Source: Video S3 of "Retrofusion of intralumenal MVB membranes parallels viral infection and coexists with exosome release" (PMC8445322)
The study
The authors build a chemically switched reporter in the human melanoma line MelJuSo to study whether vesicles inside multivesicular bodies (MVBs) fuse back with the MVB's outer (limiting) membrane. The tetraspanin CD63 carries a cytosol-facing GFP with a nuclear localization signal and a TEV protease cleavage site. The same cells express TEV protease as two separate halves, designed to be joined by a drug, the "dimerizer"; cutting would free NLS-GFP to enter the nucleus.

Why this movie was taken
It is the condition without dimerizer, to be compared with dimerizer-treated cells. One panel of living cells, greyscale, apparently GFP fluorescence only. GFP-CD63 marks MVBs/endolysosomes and the plasma membrane. The SiR-lysosome (endolysosomes) and DsRed (nuclei of protease-expressing cells) channels used in the study do not appear to be shown. Confocal, 63x objective, 37°C. The methods give one frame per 180 s for at least 6 h; no clock or scale bar is visible in the frames seen.

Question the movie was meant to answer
Without dimerizer, how does GFP signal in endolysosomes and in nuclei behave over time?

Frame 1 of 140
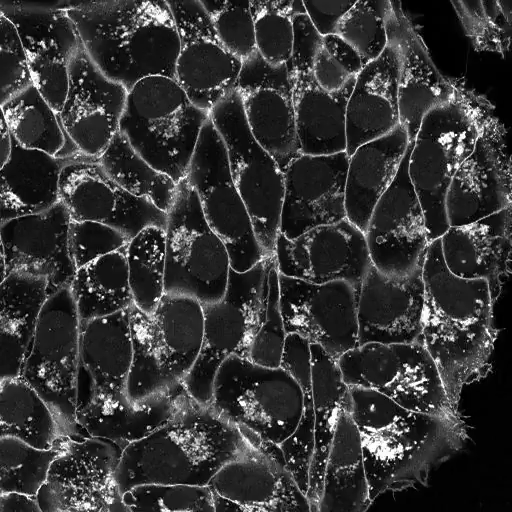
These melanoma cells carry CD63, a four-pass membrane protein, on their plasma membrane and on multivesicular bodies (MVBs) and endolysosomes, with its GFP-NLS tag facing the cytosol. When the MVB's limiting membrane buds inward, CD63 is carried onto intralumenal vesicles and the tag is sealed inside them, out of reach of a cytosolic protease. If such a vesicle fuses back with the limiting membrane (retrofusion), the tag faces the cytosol again. Reassembled TEV protease could then cut it, and the freed NLS-GFP would be imported into the nucleus. Here no dimerizer joins the protease halves, so the movie tests how much signal reaches nuclei without the switch, and whether the endolysosomal signal holds.

At the start, the reporter is mostly membrane-bound. CD63 outlines the cell borders and the thin protrusions at the edge of the colony, and fills dense clusters of vesicles, mostly beside the nucleus, where late endosomes typically gather along microtubules. Individual intralumenal vesicles cannot be resolved. Expression or vesicle load differs between cells. Many nuclei are faintly and evenly brighter than the surrounding cytoplasm, though far dimmer than the vesicles. This could be a little free NLS-GFP from background cleavage or proteolysis, or autofluorescence; it is the baseline against which later nuclei should be judged.

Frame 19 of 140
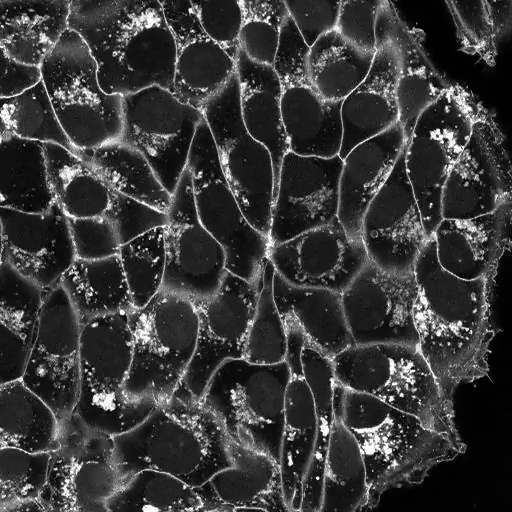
Over roughly 54 minutes, NLS-GFP does not build up in nuclei: they stay about as faint as at the start, while CD63 remains bright on the vesicles and plasma membrane. The uncut reporter therefore seems to stay anchored in membranes. The flat nuclear level argues against fast background cleavage, though slow leakage balanced by turnover would look the same. It says nothing about whether retrofusion occurs, because without joined protease a re-exposed tag would stay attached to CD63.

The cells are otherwise active. MVB/endolysosome clusters change shape and individual vesicles shift, yet most clusters stay beside their nuclei. Dynein transport probably contributes, and in this same cell line the endoplasmic reticulum is known to hold most endosomes in a perinuclear cloud (PMC4930482). Cells also slide past one another and remodel contacts. At about 36 minutes, a narrow, vesicle-rich cell recoils within 3 minutes, opening a gap crossed by thin, CD63-bearing strands, probably retraction fibres; neighbours close it over the next 12 minutes or so. Changes in single vesicles or nuclei may partly reflect movement through the confocal plane.

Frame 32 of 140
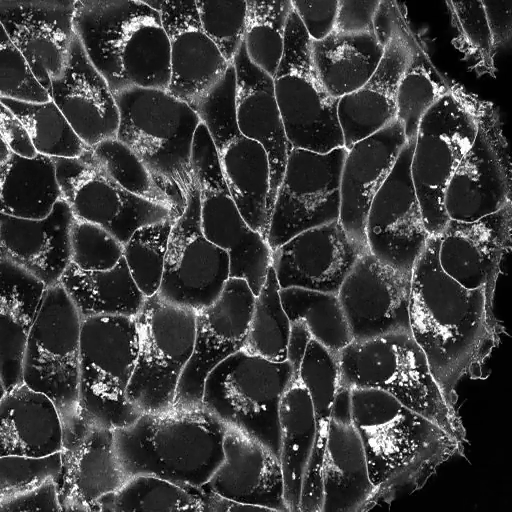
The reporter still behaves as if uncut: about 39 minutes on, NLS-GFP has not visibly risen in nuclei, while CD63 stays bright on endolysosomes and plasma membrane. With roughly 93 minutes now covered, this further limits any rapid protease leakage.

The vesicle pool is being rearranged rather than lost. In one mid-colony cell, MVBs/endolysosomes that ringed the nucleus now lie mainly along one side, and a compact cluster in another cell has loosened, probably through shifting dynein- and kinesin-driven transport, though cell movement through the optical section may contribute.

Cells keep exchanging neighbours. In the interior, a tapered cell end that held its place for the whole interval withdraws within the last 3 minutes, leaving a fan of fine CD63-bearing strands, probably retraction fibres still attached to the substrate or neighbours. Such abrupt release suggests adhesions yielding under tension. Beside it, a neighbour's nucleus and vesicle cluster shift and broaden in the same step, as that cell spreads or changes height.

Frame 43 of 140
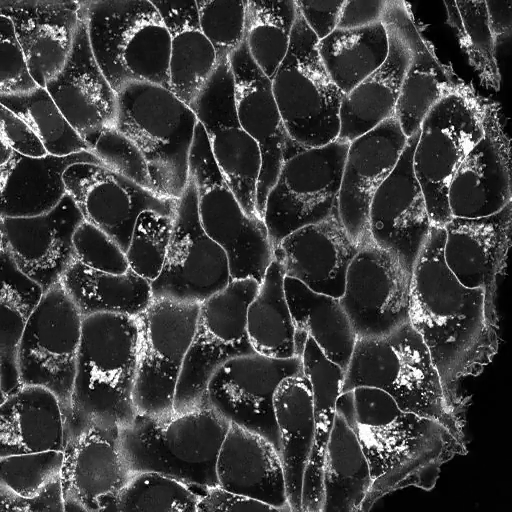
The reporter stays membrane-bound through another 33 minutes or so (about 126 in total). NLS-GFP shows no progressive rise in nuclei, while CD63 remains bright on endolysosomes and plasma membrane. Any cleavage without dimerizer therefore stays too slow, or too well balanced by turnover, to show here.

In the colony interior, the fan of retraction fibres disappears within roughly 6 to 12 minutes as neighbouring cells cover the gap; the fibres may have been reabsorbed, detached or simply overgrown. Just below, a small cell draws its broad upper end into a smooth dome over about 12 minutes. Its scattered MVBs/endolysosomes then gather there into fewer, brighter clumps beside the nucleus. Clustering by dynein, fusion between endolysosomes, or crowding as the cell rounds could each explain this, as could vesicles rising into the focal plane; it need not mean more CD63.

At the colony's lower free edge, a cell pushes out a ruffled lamella, probably driven by actin assembly, showing that the cells remain motile.

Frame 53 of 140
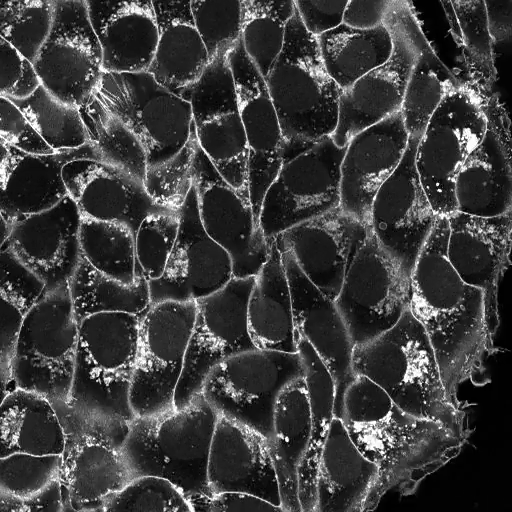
The monolayer yields locally while the reporter stays membrane-bound. After another 30 minutes (about 156 in total), NLS-GFP has still not risen in nuclei, and CD63 remains bright on endolysosomes and plasma membrane.

In the upper interior, contact between neighbours that looked intact fails within a single 3-minute step, at about 141 minutes. The cells above and to the left recoil, while the nucleus of the cell below barely moves, leaving a wide gap spanned by long CD63-bearing strands. These are probably retraction fibres and membrane tethers stretched between adhesions that held. Over the next 15 minutes or so the recoiled cells spread back, the strands shorten and the gap nearly closes. Fast release and slow recovery suggest stored contractile tension followed by active protrusion.

In the small cell that had rounded into a dome, the bright endolysosome clumps give way to smaller, scattered vesicles. This favours reversible crowding or focal shift over lasting fusion. A compact cluster in another cell likewise spreads around its nucleus.

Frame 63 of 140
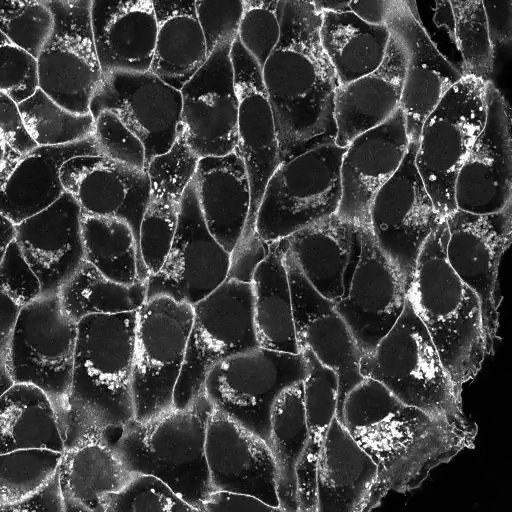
The monolayer reseals its gap while the reporter stays membrane-bound. About 30 minutes on (186 in total), NLS-GFP has still not risen in nuclei, and CD63 remains bright on endolysosomes and plasma membrane, extending the evidence against rapid protease leakage.

In the upper interior, the remaining CD63-bearing strands fade over roughly 9 to 15 minutes and the cells regain a continuous border. Advancing lamellae probably cover or reabsorb the strands. A small cell beside the closing gap becomes a sharply outlined oval, through rounding or a shift in height. Just to its right, a cell withdraws its tapered lower end within about 6 minutes and its base flattens, with the neighbour below filling the space. No gap opens, so here retraction and spreading stay matched.

Endolysosomes keep redistributing: in two cells near the free edge, compact clusters loosen into separate vesicles without evident loss of signal, which fits motor-driven dispersal better than degradation, though focal shifts may contribute.

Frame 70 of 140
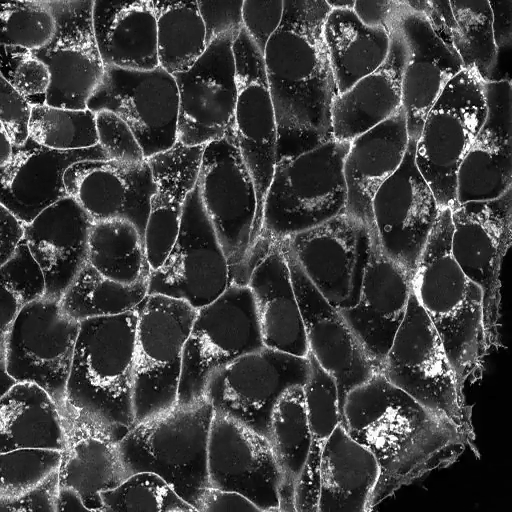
A contact fails at the upper-left side of the monolayer while the reporter stays largely uncut. Within about 3 minutes, at roughly 189 minutes, one cell recoils, opening a gap crossed by fine CD63-bearing strands, probably retraction fibres. Its free side looks bubbly, and over the next 9 minutes or so it shrinks to a small round profile packed with endolysosomes, its nucleus no longer distinct. This abrupt release again suggests stored tension. The cell may be rounding up, detaching or being squeezed out of the optical section; division or death cannot be judged. The gap is only partly closed about 18 minutes later. Other openings, near the upper-right edge and in the lower left, fill as neighbours spread.

Across the field, NLS-GFP still shows no general rise in nuclei after about 207 minutes. In the cell below the recoil, a relatively bright nucleus comes back into clear view as the cell reshapes. It was already well above the typical nucleus in the first frame, so its prominence reflects long-standing variation between cells and a change in height rather than release triggered by the recoil. Near the free edge, one endolysosome cluster tightens, showing that dispersal is reversible.

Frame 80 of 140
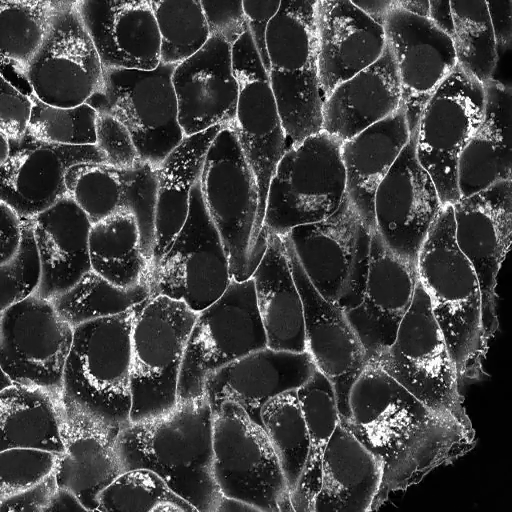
The reporter remains largely uncut: 30 minutes on (about 237 in total), CD63 still marks membranes and NLS-GFP shows no general nuclear rise. The brighter nucleus below the earlier recoil has not brightened further, so it gives no evidence of ongoing local release.

Large ring-shaped endolysosomes near the right side reveal CD63 on their limiting membrane around a dim lumen. One persists near its nucleus throughout, so this compartment can keep its outer CD63 for at least 30 minutes. The dim lumen suggests few labelled intralumenal vesicles, but doesn't exclude them.

At the upper left, the small rounded cell keeps shrinking and then leaves the optical plane within the last 3 minutes. Neighbours take most of its space but a narrow slit is left; extrusion upward or withdrawal sideways is possible, but its fate is unseen. In the upper interior, another cell's top border becomes scalloped and then dome-like beside a small opening, probably as cortical tension outweighs adhesion there. A narrow slit nearby fills late, so loosening and resealing continue together.

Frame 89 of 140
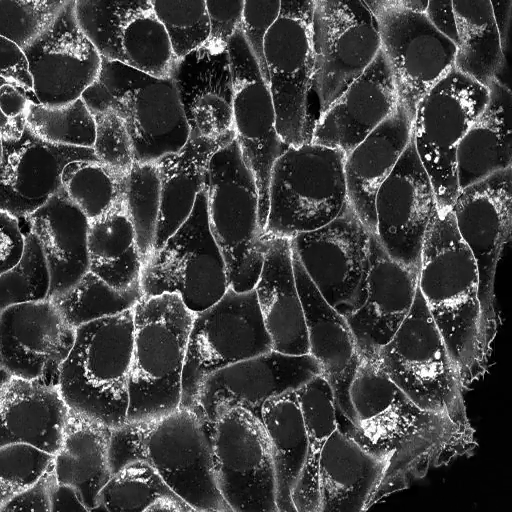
The uncut reporter stays on membranes: after 27 more minutes (about 264 in total), NLS-GFP shows no general nuclear rise and CD63 still marks endolysosomes and plasma membrane.

In the upper interior, a broad cell detaches and rounds. At first its nucleus is still a faint disc, with endolysosomes gathered at two opposite sides and a diffuse CD63 band running between them. Its borders hold for about 9 minutes, and over roughly 9 more they pull inward to an oval while the disc darkens to the level of the cytoplasm and vesicles crowd the middle. It then shrinks to a small, vesicle-packed profile beside a gap lined with fine CD63-bearing strands, probably retraction fibres. Mitotic rounding with nuclear envelope breakdown would fit, with the cell rising above the optical plane on a smaller base, but vesicles lying over the nucleus could give the same band, and without a DNA marker, death or extrusion remains possible. At the upper left, small round profiles appear near where a cell vanished earlier. That could be its return, even as daughters, so extrusion there is less certain.

Elsewhere, the scalloped, domed border smooths and its small opening closes, while a nearby slit widens. The ring-shaped endolysosome persists, further supporting stable CD63 on its limiting membrane.

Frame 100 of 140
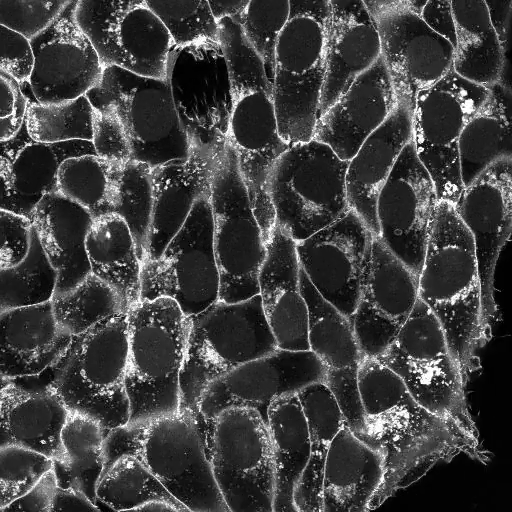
The monolayer loses a cell from the optical plane while the reporter stays uncut. After 33 more minutes (about 297 in total), NLS-GFP shows no general nuclear rise, and CD63 still marks endolysosomes and plasma membrane.

In the upper interior, the rounded, vesicle-packed cell shrinks out of focus over about 12 minutes. It leaves short, parallel CD63-bearing streaks that remain visible through this interval, probably retraction fibres or membrane left on the substrate, so CD63 can persist in membrane outside the cell body. The cell may have rounded up for mitosis or been extruded or detached; no daughters have appeared in the gap. Neighbours below extend ragged protrusions into it, but it remains open, unlike earlier gaps that closed within 15 to 20 minutes. The slit to its right does seal, within about 20 minutes.

At the upper left, a small round profile broadens over roughly 12 minutes, which fits a cell respreading there. At the free edge, the ruffled lamella draws back to a tapered tip, so protrusion there is reversible.

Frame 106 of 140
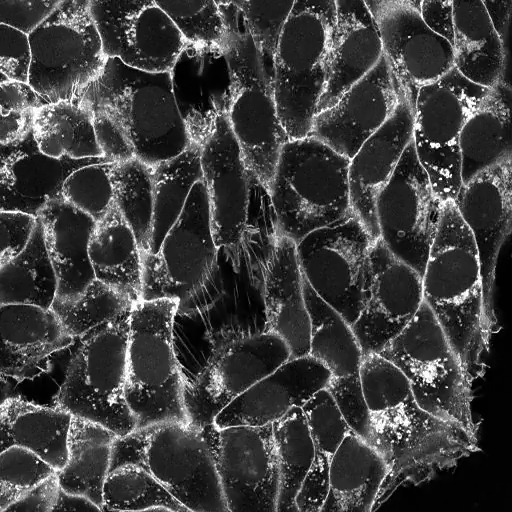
The monolayer tears at a mid-colony junction while the reporter stays membrane-bound. A small opening appears where several cells meet, and within the next 3 minutes it widens abruptly. The narrow cell above recoils upward, carrying its nucleus, and the cell below pulls down with its endolysosome cluster still beside its nucleus. Long CD63-bearing strands, probably retraction fibres and tethers, span the gap. A weak point that opens and then spreads suggests load shifting onto neighbouring adhesions until they yield. Displaced nuclei imply that whole cell bodies were under tension, unlike the earlier break where a nucleus barely moved.

At the upper left, a gap opens within about 3 minutes, then mostly fills over the next 6 to 9 as a vesicle-rich cell spreads beneath the strands. Another opens at the lower left. The older vacancy in the upper interior is only slightly narrower.

After about 315 minutes, NLS-GFP still shows no general nuclear rise, even in the recoiling cells, so this mechanical disturbance does not visibly release the reporter. The ring-shaped endolysosome also persists.

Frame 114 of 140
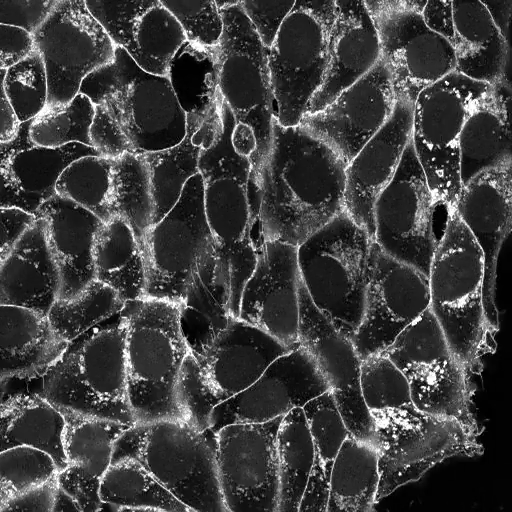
The monolayer repairs its mid-colony tear, and the reporter stays membrane-bound. About 24 minutes on (339 in total), NLS-GFP shows no general nuclear rise, even in cells that recoiled and respread.

The narrow cell above the tear sends its lower margin back down, but its nucleus stays behind: after recoiling by about a nuclear length, it regains only about a sixth of that distance. Its neighbours advance beneath the CD63-bearing strands, leaving only a small opening. Recoil took about 3 minutes and most of the closure about 20, so the gap is refilled by active spreading of thin margins, while the cell body does not simply spring back. The lower-left gap also nearly closes.

Beside the older vacancy, the cell on its right carries its nucleus steadily upward while the space narrows, so whole-cell migration probably helps fill it. Within about 6 minutes, small membrane-bounded profiles appear behind and beside this cell; they could be tails, blebs or neighbours' protrusions rising into focus. Toward the right edge, a slit widens gradually into a smooth oval without recoil, suggesting slow contact loosening.

The solitary ring-shaped endolysosome flattens and fades as it reaches the tip of the neighbouring vesicle cluster, and is no longer distinct by about 330 minutes. It may have collapsed, fused with that cluster or tilted out of focus.

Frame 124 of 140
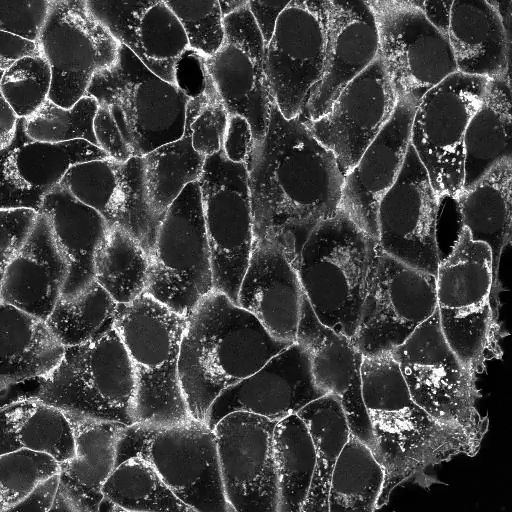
The monolayer finishes closing its mid-colony tear while the reporter stays membrane-bound: 30 minutes on (about 369 in total), NLS-GFP shows no general nuclear rise. The cell on the tear's lower right spreads a broad lamella up to the opposite border. The opening is almost gone within about 20 minutes, and the CD63-bearing strands then disappear, probably covered or reabsorbed. The nucleus displaced by the tear drifts slowly back, but has recovered only about a third of its shift, so the cell body lags far behind its spreading margin.

In the upper interior, the old vacancy shrinks slowly to a smooth oval. Two membrane-bounded profiles below it enlarge side by side and contain CD63-positive vesicles. This favours small cells respreading over the blebs or tails I suggested before; they could be daughters of the cell that vanished, but no division was seen.

Toward the right edge, the slit lengthens, mostly in the second half of the interval. The cell below draws its tapered top into a blunt edge, which fits contraction with weakening adhesion. Its nucleus stays clearly outlined, bordered by endolysosomes, with only diffuse streaks of signal across it, probably vesicles above or below the section or folds of the nucleus.

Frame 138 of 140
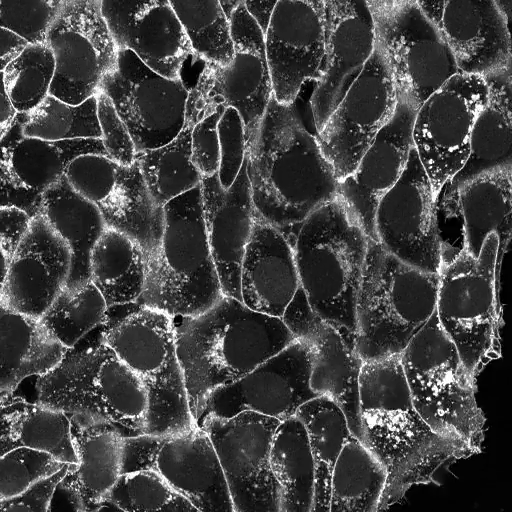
The uncut reporter stays on membranes almost to the movie's end: after 42 more minutes (about 411 in total), NLS-GFP shows no general nuclear rise, and CD63 still marks endolysosomes and plasma membrane. Without dimerizer, nuclear delivery is therefore negligible at this sensitivity, giving a steady baseline for treated cells. This neither shows nor excludes retrofusion. Near the free edge, a dense endolysosome cluster loosens into separate vesicles without evident signal loss.

The monolayer keeps opening and resealing. Toward the right edge, the slit stays smooth for about 27 minutes, then becomes ragged and smaller as neighbours protrude into it. The cell below forms a finger-like extension while its nucleus remains outlined, so it is reshaping its margin rather than rounding. In the upper interior, a new slit widens within about 6 minutes. The two small profiles lose their lobed borders and elongate, consistent with spreading cells. Just above them, small membrane-bounded bubbles appear late beside the shrinking vacancy, perhaps blebs or folded protrusions. At the lower left, a gap reopens and only partly refills.

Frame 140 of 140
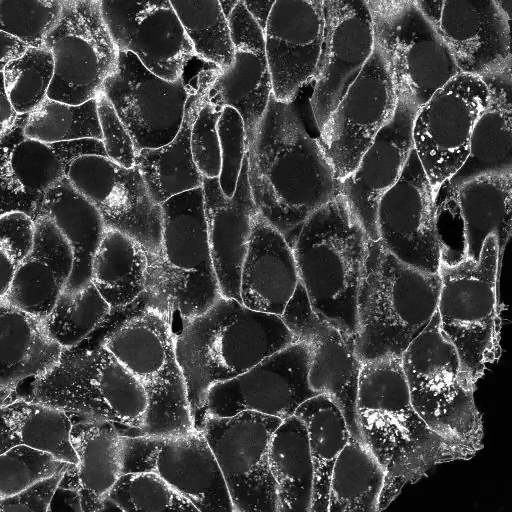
The reporter ends the movie still largely uncut: after about 417 minutes, CD63 remains on endolysosomes and plasma membrane, and NLS-GFP shows no general nuclear rise. Without dimerizer, neither background cleavage nor the cells' repeated recoil and respreading visibly delivers GFP to nuclei. Nuclear accumulation in treated cells could therefore be attributed to joined protease, but this control alone cannot show whether retrofusion supplies its substrate.

The monolayer keeps remodelling. At the mid-colony junction that tore earlier, a small opening lengthens over these 6 minutes, with fine CD63-bearing strands above it, probably retraction fibres. This suggests a persistently weak or highly loaded contact, though here it yields gradually. In the upper interior, membrane-bounded loops extend into the old vacancy, consistent with protrusions or blebs filling it; the lower-left gap narrows too. Near the free edge, a dense endolysosome cluster splays into streaks away from its nucleus, probably along microtubules, while another cluster farther inside tightens.

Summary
In these melanoma cells, GFP-NLS stays attached to CD63 unless it is cut. Inward budding hides the tag inside MVBs, and retrofusion would return it to the cytosol. Without dimerizer, CD63 still marked plasma membrane and MVBs/endolysosomes from 0 to about 417 minutes, and nuclei showed no general rise in NLS-GFP. Vesicle clusters tightened, loosened and moved around nuclei, probably by microtubule transport.

The monolayer was mechanically active. Contacts broke within single 3-minute steps near 36, 93, 141, 189, 303 and 315 minutes, leaving CD63-bearing strands, probably retraction fibres. The gaps at 141 and 315 minutes largely closed within about 15 to 25 minutes as neighbours spread. A cell that rounded at about 250 to 264 minutes left the optical plane by about 276. Its space refilled slowly, and two small profiles appeared just below it near 333 minutes and later elongated. None of this remodelling visibly released GFP into nuclei.

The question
Without dimerizer, nuclear signal stays low. The median nucleus goes from 30 to 34 on the 0 to 255 display scale, less in proportion than the whole field brightens (54 to 67), so it is not selective nuclear build-up. In a companion movie of the paper, presumably the dimerizer condition, nuclei rise from 26 to about 90 by frame 79. Some nuclei here are brighter than others, but the brightest interior one I followed already stood out in frame 1.

Endolysosomal signal also persists. Bright puncta change little in number (122 in frame 1, 105 in frame 140, with most values in between higher) and in typical brightness, whereas in the companion movie they fall from 190 to 43. Clusters disperse and re-form, and puncta counts cannot separate that from focus or slow turnover, but there is no sign of strong loss or bleaching.

By eye and by measurement, the movie therefore answers both parts for the population. Slow cleavage balanced by loss remains possible, and protease-expressing cells cannot be identified here. The control neither shows nor excludes retrofusion, which needs the dimerizer comparison.

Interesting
1. One large ring-shaped endolysosome kept CD63 on its limiting membrane from the first frame to about 320 minutes, then flattened and merged visually with the tip of its neighbouring cluster (frames 1, 53 and 106). It could be a swollen compartment with few labelled intralumenal vesicles. Confidence: high for persistence, low for fusion. Test: z-stacks, electron microscopy and PIKfyve activity.

2. Cells recoiled in minutes but respread over tens of minutes (frames 53 and 114). After the 315-minute tear, one nucleus was displaced by about its own length and had recovered only about a third of that by frame 124, so margins close the gap well before the cell body returns. CD63-bearing strands and streaks remained, so some may become migrasomes, which form on retraction fibres with the help of tetraspanins (PMC9950420), or shed membrane. Confidence: high for recoil, low for shedding. Test: laser cutting, myosin inhibition, and TSPAN4 with substrate imaging.

3. One cell gathered endolysosomes on opposite sides of a faint nuclear disc with a diffuse band between them (frame 80), lost the disc's contrast as it rounded, and vanished. The two small profiles in frame 140 could be its daughters. If so, nuclear envelope breakdown would mix nuclear and cytosolic contents, which matters for a nuclear readout. But similar central signal lay over nuclei that did not divide, so the band alone is weak evidence. Confidence: low to moderate. Test: a histone marker with z-stacks.

